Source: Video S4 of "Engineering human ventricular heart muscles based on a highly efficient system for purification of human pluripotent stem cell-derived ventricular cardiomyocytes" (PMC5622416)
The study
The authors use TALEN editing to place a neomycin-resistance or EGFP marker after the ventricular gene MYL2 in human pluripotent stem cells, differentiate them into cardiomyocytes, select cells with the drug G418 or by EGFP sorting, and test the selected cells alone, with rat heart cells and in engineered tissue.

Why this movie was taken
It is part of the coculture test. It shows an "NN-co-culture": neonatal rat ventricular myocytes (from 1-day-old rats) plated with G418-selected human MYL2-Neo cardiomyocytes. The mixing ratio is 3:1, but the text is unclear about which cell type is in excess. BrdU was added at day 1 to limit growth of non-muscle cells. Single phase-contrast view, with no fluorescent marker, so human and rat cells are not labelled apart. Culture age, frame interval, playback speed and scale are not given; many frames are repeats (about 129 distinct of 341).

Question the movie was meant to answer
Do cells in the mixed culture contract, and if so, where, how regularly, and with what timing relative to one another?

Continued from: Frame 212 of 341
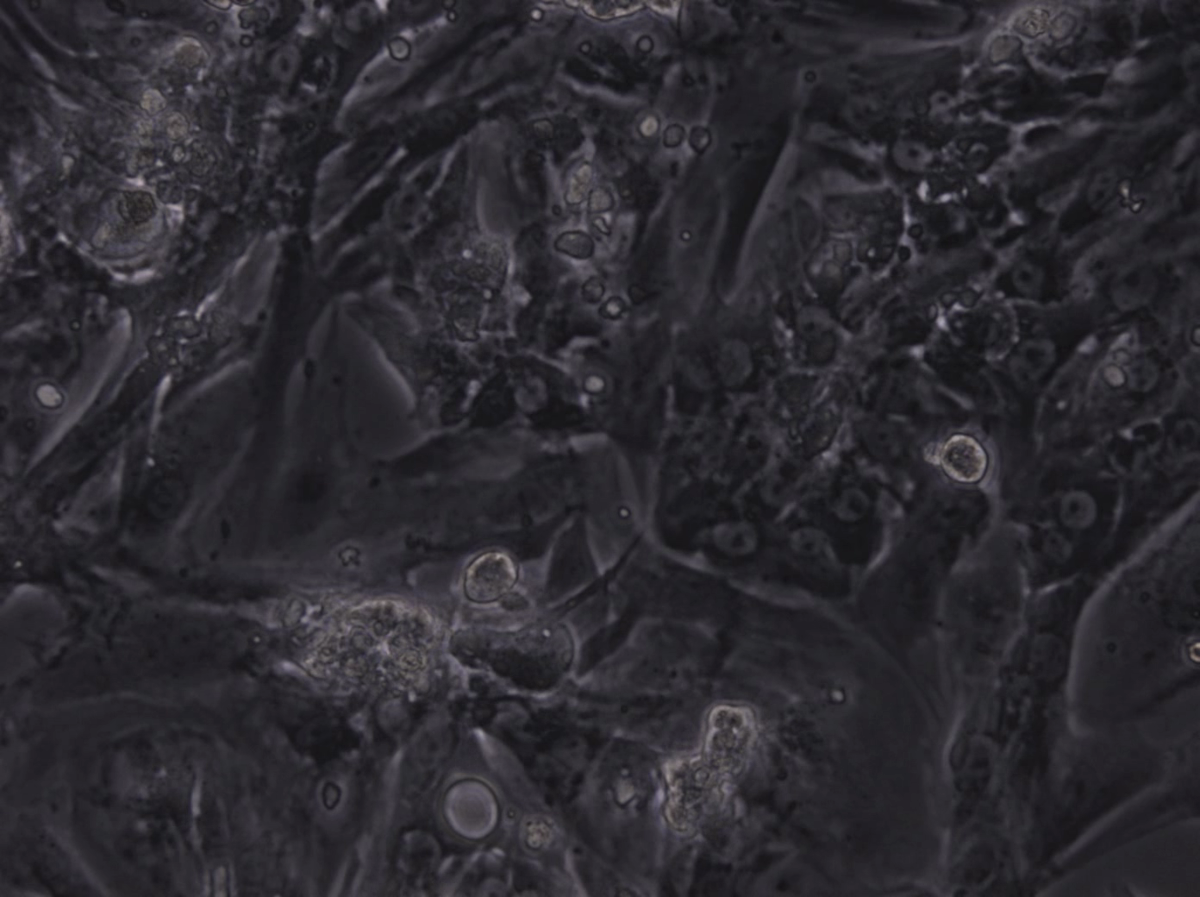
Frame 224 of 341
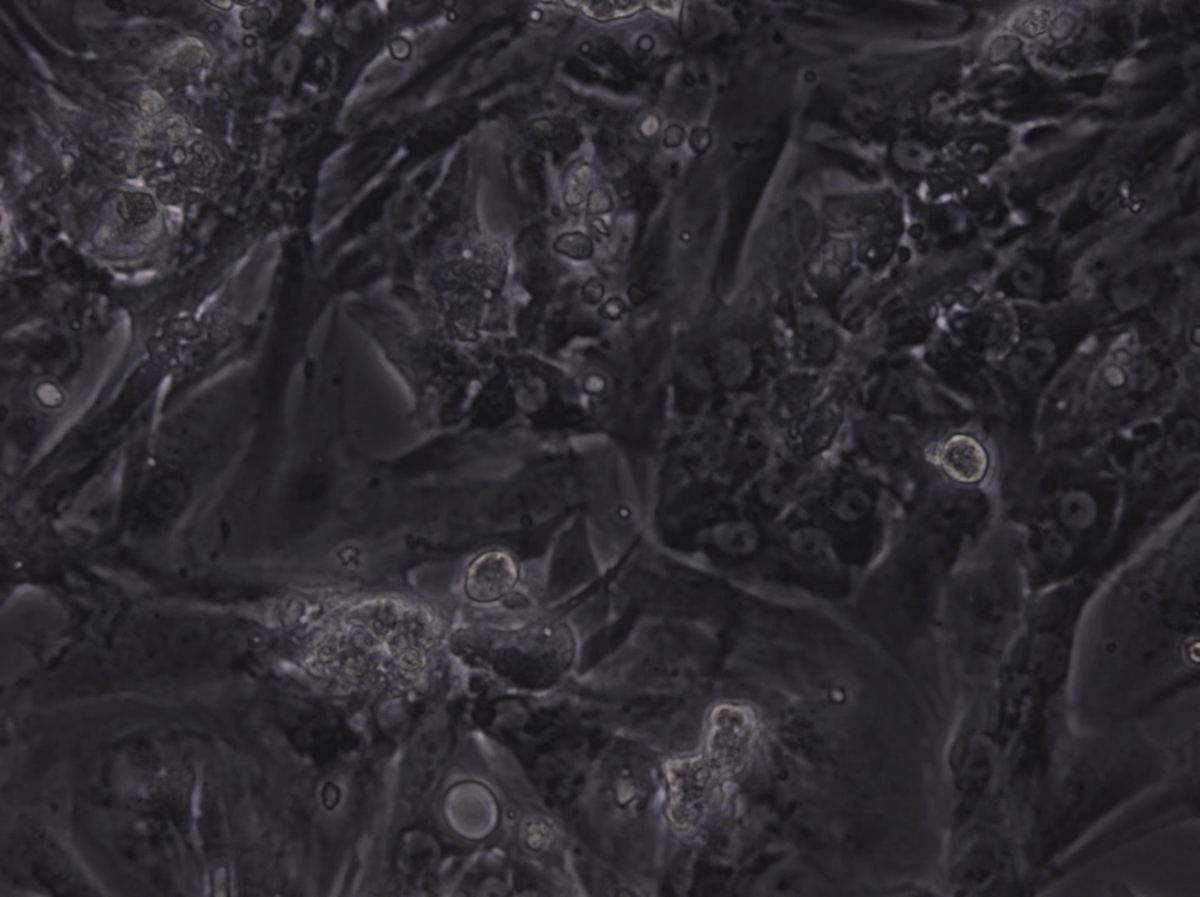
The coculture begins to relax from its fifth beat. It holds peak shortening until frame 221. From frame 222 the clump's upper lobe is about two thirds of the way back, and the flanks of the granular mass around the upper rounded cell are almost fully out again. The pointed cell above the smooth round body has also nearly returned.

In those early patches calcium is probably falling and cross-bridges are releasing, while recoil of stretched adhesions carries the cells back. The smooth round body and the granular, nucleated area are still at their furthest positions. The rounded cell beside the large dark cell follows a mixed course, with one part of its movement undone and another at its greatest, as expected for a body pulled by both early and late neighbours.

That cell sits between the early group by the large dark cell and cells with a later pull, so it marks a place where timing changes over a short distance. A sharp change like that would be expected where coupling is weak or where cells with different kinetics meet.

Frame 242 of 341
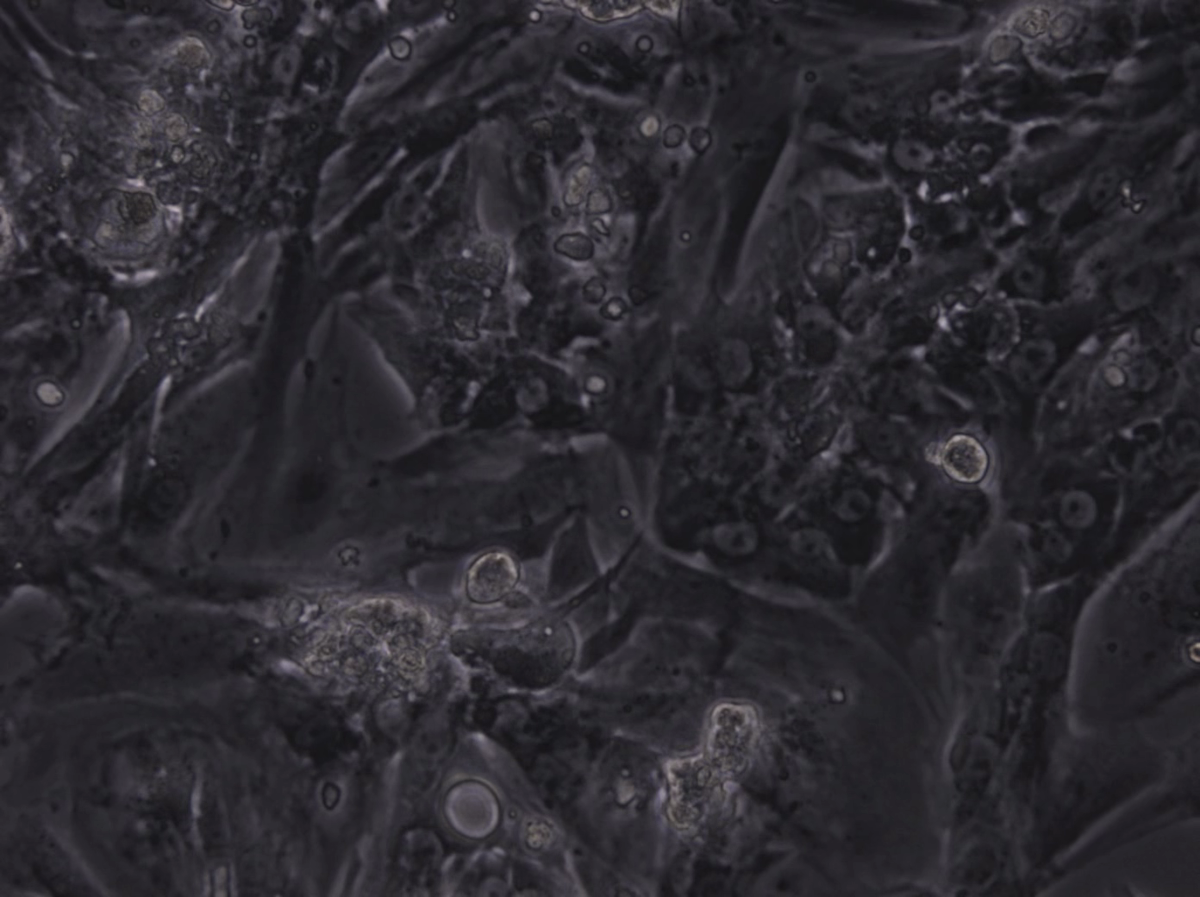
The coculture completes its fifth relaxation and returns to rest, without any extra twitch between beats. At frame 230 the early patches, including the two-lobed clump and the granular mass around the upper rounded cell, are at rest, while the smooth round body and the granular, nucleated area are still letting go. From frame 240 everything is at its resting position.

The rounded cell beside the large dark cell finishes its return in this interval, and the small body at its lower edge stays visible, so neither signals a separate contraction there. The single movement of this interval is recovery.

The absence of extra beats, in this rest as in the earlier ones, suggests that no second pacemaker is escaping in this part of the layer, as poorly coupled patches would be free to do. A faster event hidden between image updates could still be missed. With diastole reached in all patches, the layer is ready to be excited again, provided sodium and calcium channels have recovered.

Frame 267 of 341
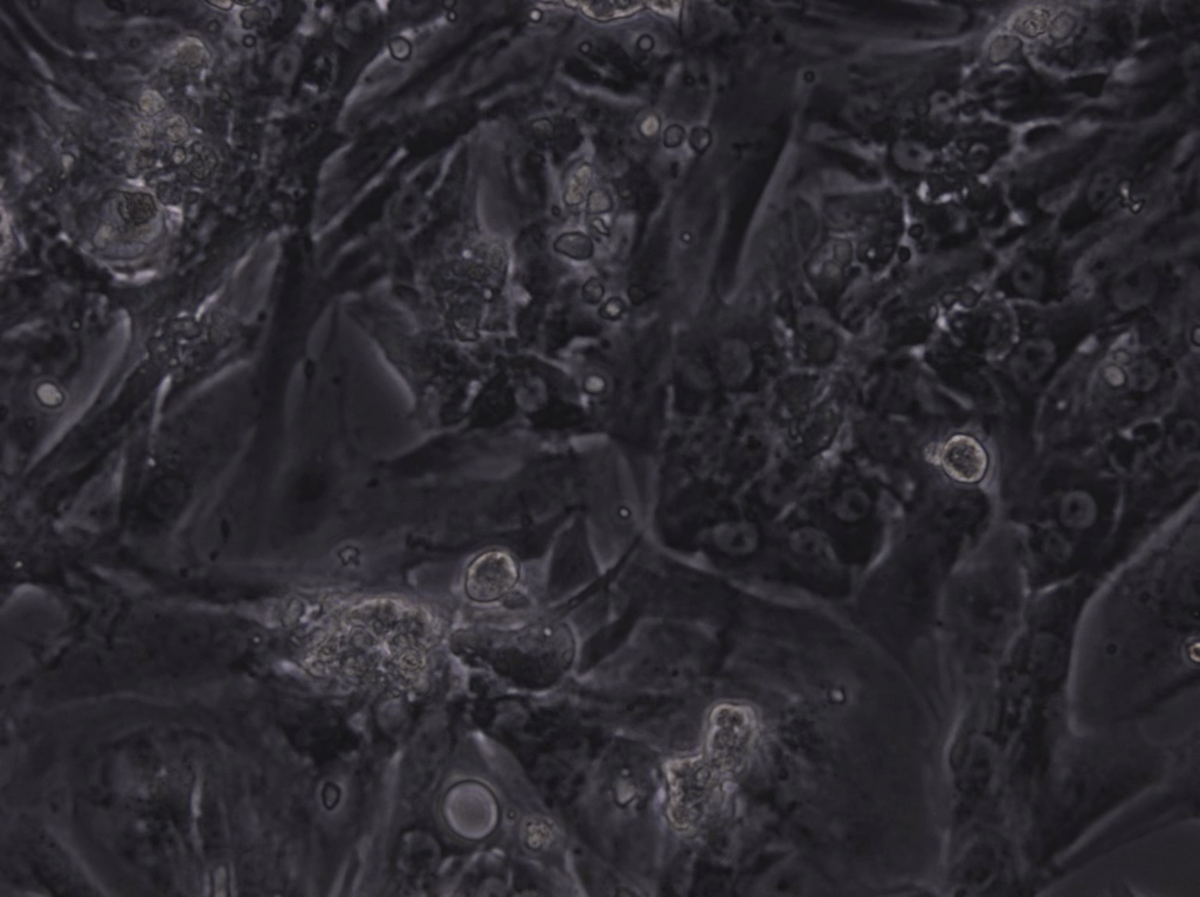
The coculture contracts for the sixth time within this interval and is already relaxing by its end. Shortening begins at frame 249, peaks from frame 258, 46 frames after the last peak, and gives way at frame 267. The flanks of the granular mass around the upper rounded cell move in and nearly return. The granular, nucleated area above the paired nuclei is still drawn toward its centre at the end, and its fine texture moves as organelles and borders are carried by shortening cells.

The partly contracted stage before the peak shows more shortening than it did early in the movie, about two fifths of the full stroke compared with under a third. The stage after the peak shows correspondingly less. A beat slightly shorter than five image updates would shift the sampling in this way, so these are successive real beats, and not one beat played repeatedly.

The small, steady shift also means that the intervals are very even. One pacemaker with little variation, spreading through coupled cells, would explain that; its location and species cannot be told from motion.

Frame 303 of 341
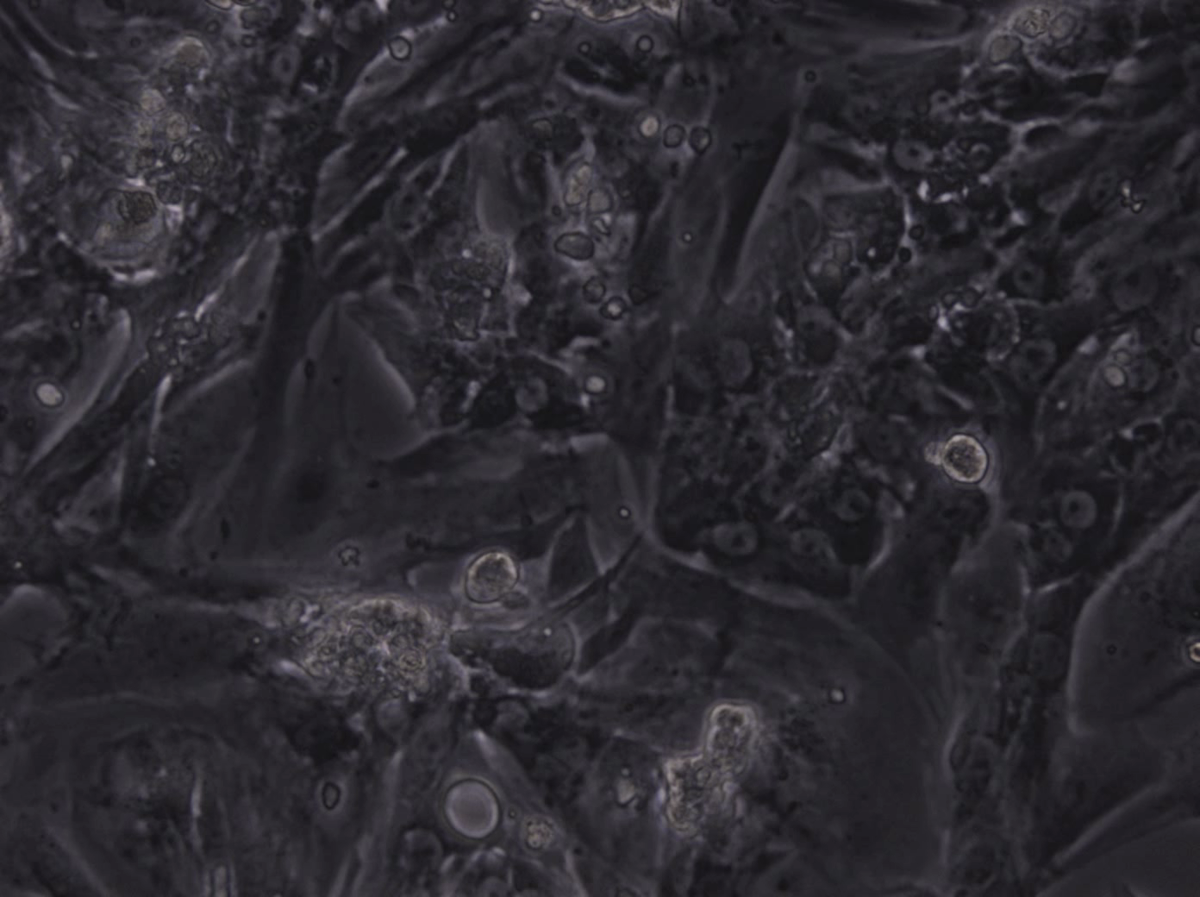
The coculture relaxes from its sixth beat, rests, and starts to shorten again by the end. The granular, nucleated area and the smooth round body keep some displacement at frame 278 and lose it by frame 287. From frame 296 the early patches move inward once more: both flanks of the granular mass around the upper rounded cell, the clump's upper lobe and the pointed cell's tip are partly drawn in. The round bodies above the centre of the layer are carried slightly as well.

These bodies lie on cells that belong to the contracting network, so they report the pull of myocytes beneath. The nucleated area has hardly started at this stage, which again places its activation or force development later than that of the early patches.

The tension is rising at the end because calcium is presumably rising in the early group. That the late group was the last to relax and is now the last to start shows a delay of the whole contraction, with the resting gap between them preserved. Slow conduction or slow kinetics both remain possible.

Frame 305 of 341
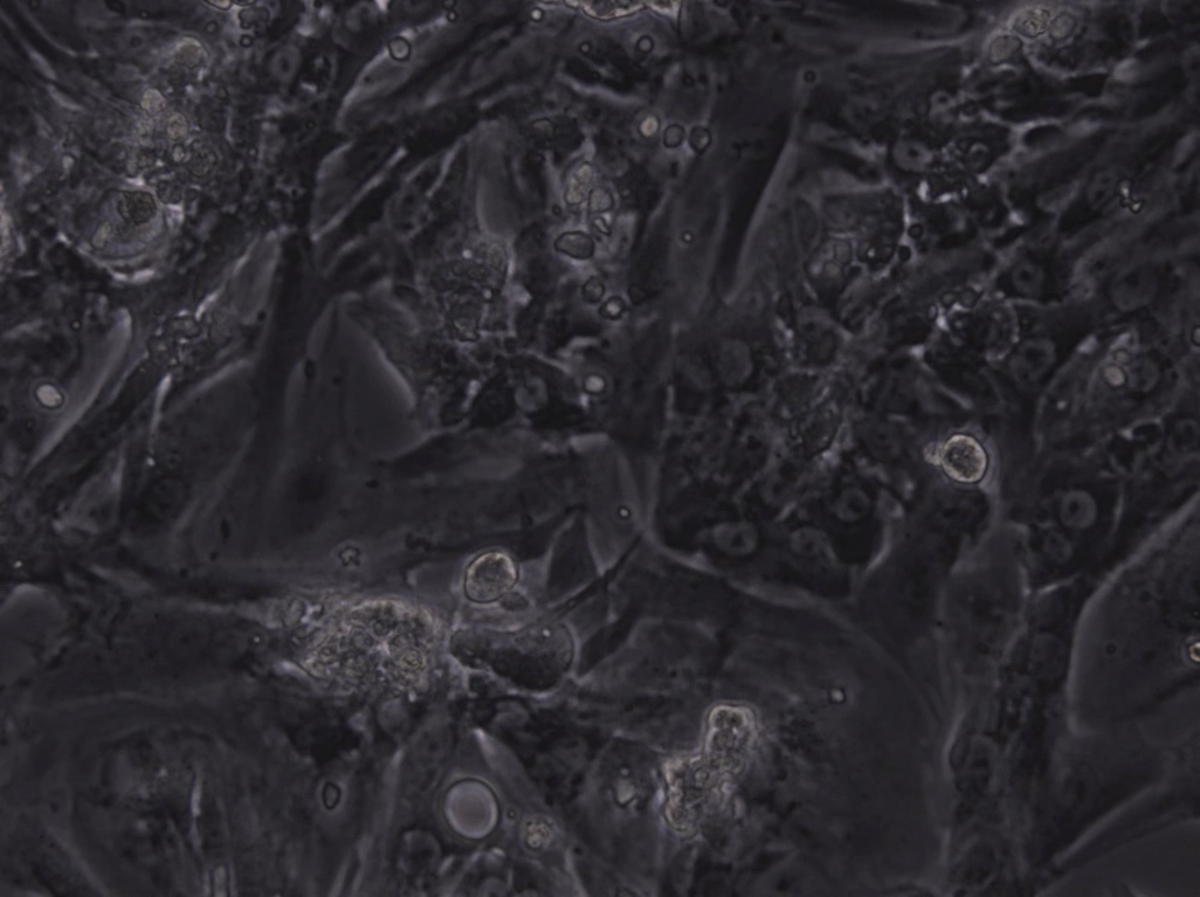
The coculture reaches the peak of its seventh contraction. Within these two frames it steps from partial to full shortening, 47 frames after the sixth peak. The clump's upper lobe moves further toward the large dark cell, the flanks of the granular mass around the upper rounded cell close in on it, the bodies above the centre shift with their cells, and the granular, nucleated area now draws strongly toward its centre.

This is the power stroke, continuing in the same direction as the preceding partial movement, so cross-bridges are engaging and calcium is still high. Relaxation would run the other way.

Most of the stroke appears in a single image update, so the true speed of shortening is faster than this sampling can follow. Patches far apart take this step together, although the broad cells separating them hardly move. That favours electrical spread over mechanical pull alone, without proving it. The dark strands beside the broad cells stay still, so neither focus nor field drift explains the change.

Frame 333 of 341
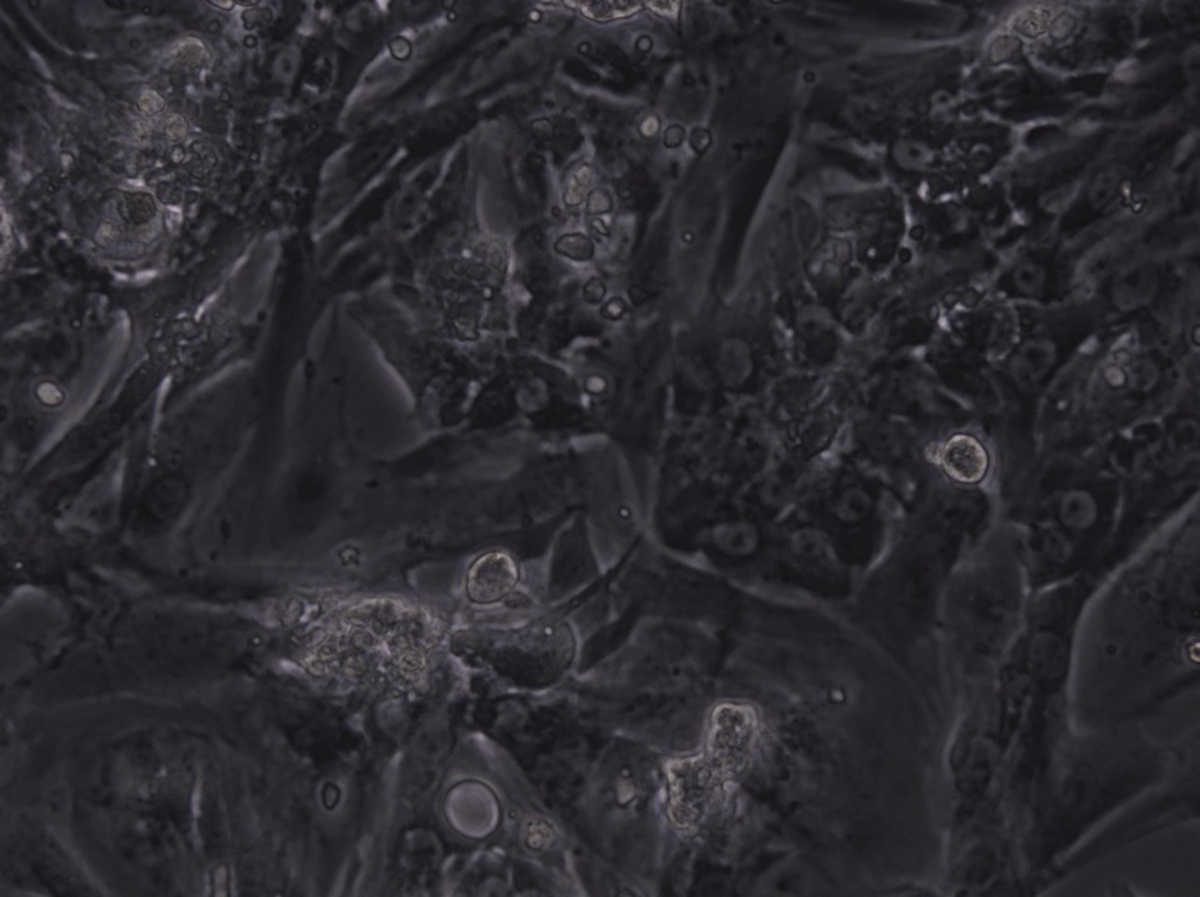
The coculture relaxes from its seventh beat and ends the interval at rest. At frame 314 the granular mass around the upper rounded cell has nearly recovered and the clump is most of the way back. At frame 324 only the granular, nucleated area, the patch above the centre and the smooth round body are still slightly drawn in, and by frame 332 every patch is at its resting position.

The order is the same as in every earlier beat: early patches lead and late ones follow. A link that holds this order over seven beats is stable, which suggests fixed conduction paths or fixed differences in how quickly the cells contract and relax. Calcium uptake and elastic recoil complete the cycle in both groups.

The rounded cell beside the large dark cell has also returned, with the small body at its lower edge still visible, and has crept by only a very small amount since the start. The layer has thus beaten repeatedly without lasting deformation. What the movie leaves open is which patches are rat and which human.

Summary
The coculture beats strongly enough to move about 60% of the visible layer measurably, in seven contractions with peaks starting at frames 24, 72, 119, 165, 212, 258 and 305. The clip opens late in a relaxation, before the first of them. In each beat, cells converge on several centres: the granular mass around the upper rounded cell, the space between the two-lobed clump and the pointed cell, the patch above the centre and the granular, nucleated area. This is how myocytes shorten when calcium engages myosin, and each patch retraces its path as calcium is cleared and stretched neighbours recoil.

The largest movements are about 7% of the width of the smooth round body, so they are easily missed by eye. Each cycle is sampled by five images: partial shortening, peak, partial relaxation, a late remainder and rest. The broad cells between patches move little, and the dark strands beside them not at all. Resting positions are almost unchanged at the end.

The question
Yes, the mixed culture contracts, in separate patches divided by quiet cells. The rhythm is very regular: peaks are 46–48 frames apart, and a slow, steady shift between beat and sampling shows that the cycle is slightly shorter than five images and varies by roughly 1%. That shift also rules out a simple looped clip. The true rate is unknown because the frame interval and playback speed are not given, and a beat faster than the imaging could be aliased.

All patches share the rhythm, but not the exact timing. The granular mass, the clump and the large dark cell lead; the nucleated area, the smooth round body, the patch above the centre and a column of cells beside the far broad cell follow by about half to three quarters of an image, or 10–15% of a cycle, in every beat. Rat-human coupling is not tested, because the cells are unlabelled and either species might supply the whole network.

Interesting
1. The late patches both start and finish late, so slow relaxation alone does not explain them. Delayed conduction could: passing through fibroblasts adds milliseconds (PMC3123623), and in another mixed culture conduction was much slower in strands of mouse stem-cell-derived myocytes than in primary ones, 5.5 against 34.9 cm/s (PMC4585316). Slower contraction in one cell type is the rival. I am fairly sure of the lag and unsure of its cause. Fast voltage and calcium imaging of both groups would decide.

2. Patches beat together across broad cells that barely deform. This suggests electrical links through quiet, possibly non-muscle cells, although weak mechanical pull, or myocyte paths running around them, could contribute. My confidence is moderate. Blocking gap junctions, and separately stopping force with a myosin inhibitor while imaging calcium, would separate these.

3. The intervals are remarkably even, with no missed or alternating beats, as expected if one pacemaker drives the field. In linear myocyte networks joined by fibroblasts, beat intervals were not always steadied by the connection (PMC3123623), so this evenness hints at good coupling. Confidence is low with seven beats. A longer recording with a human-specific label would show whether human cells lead, follow or merely ride along.

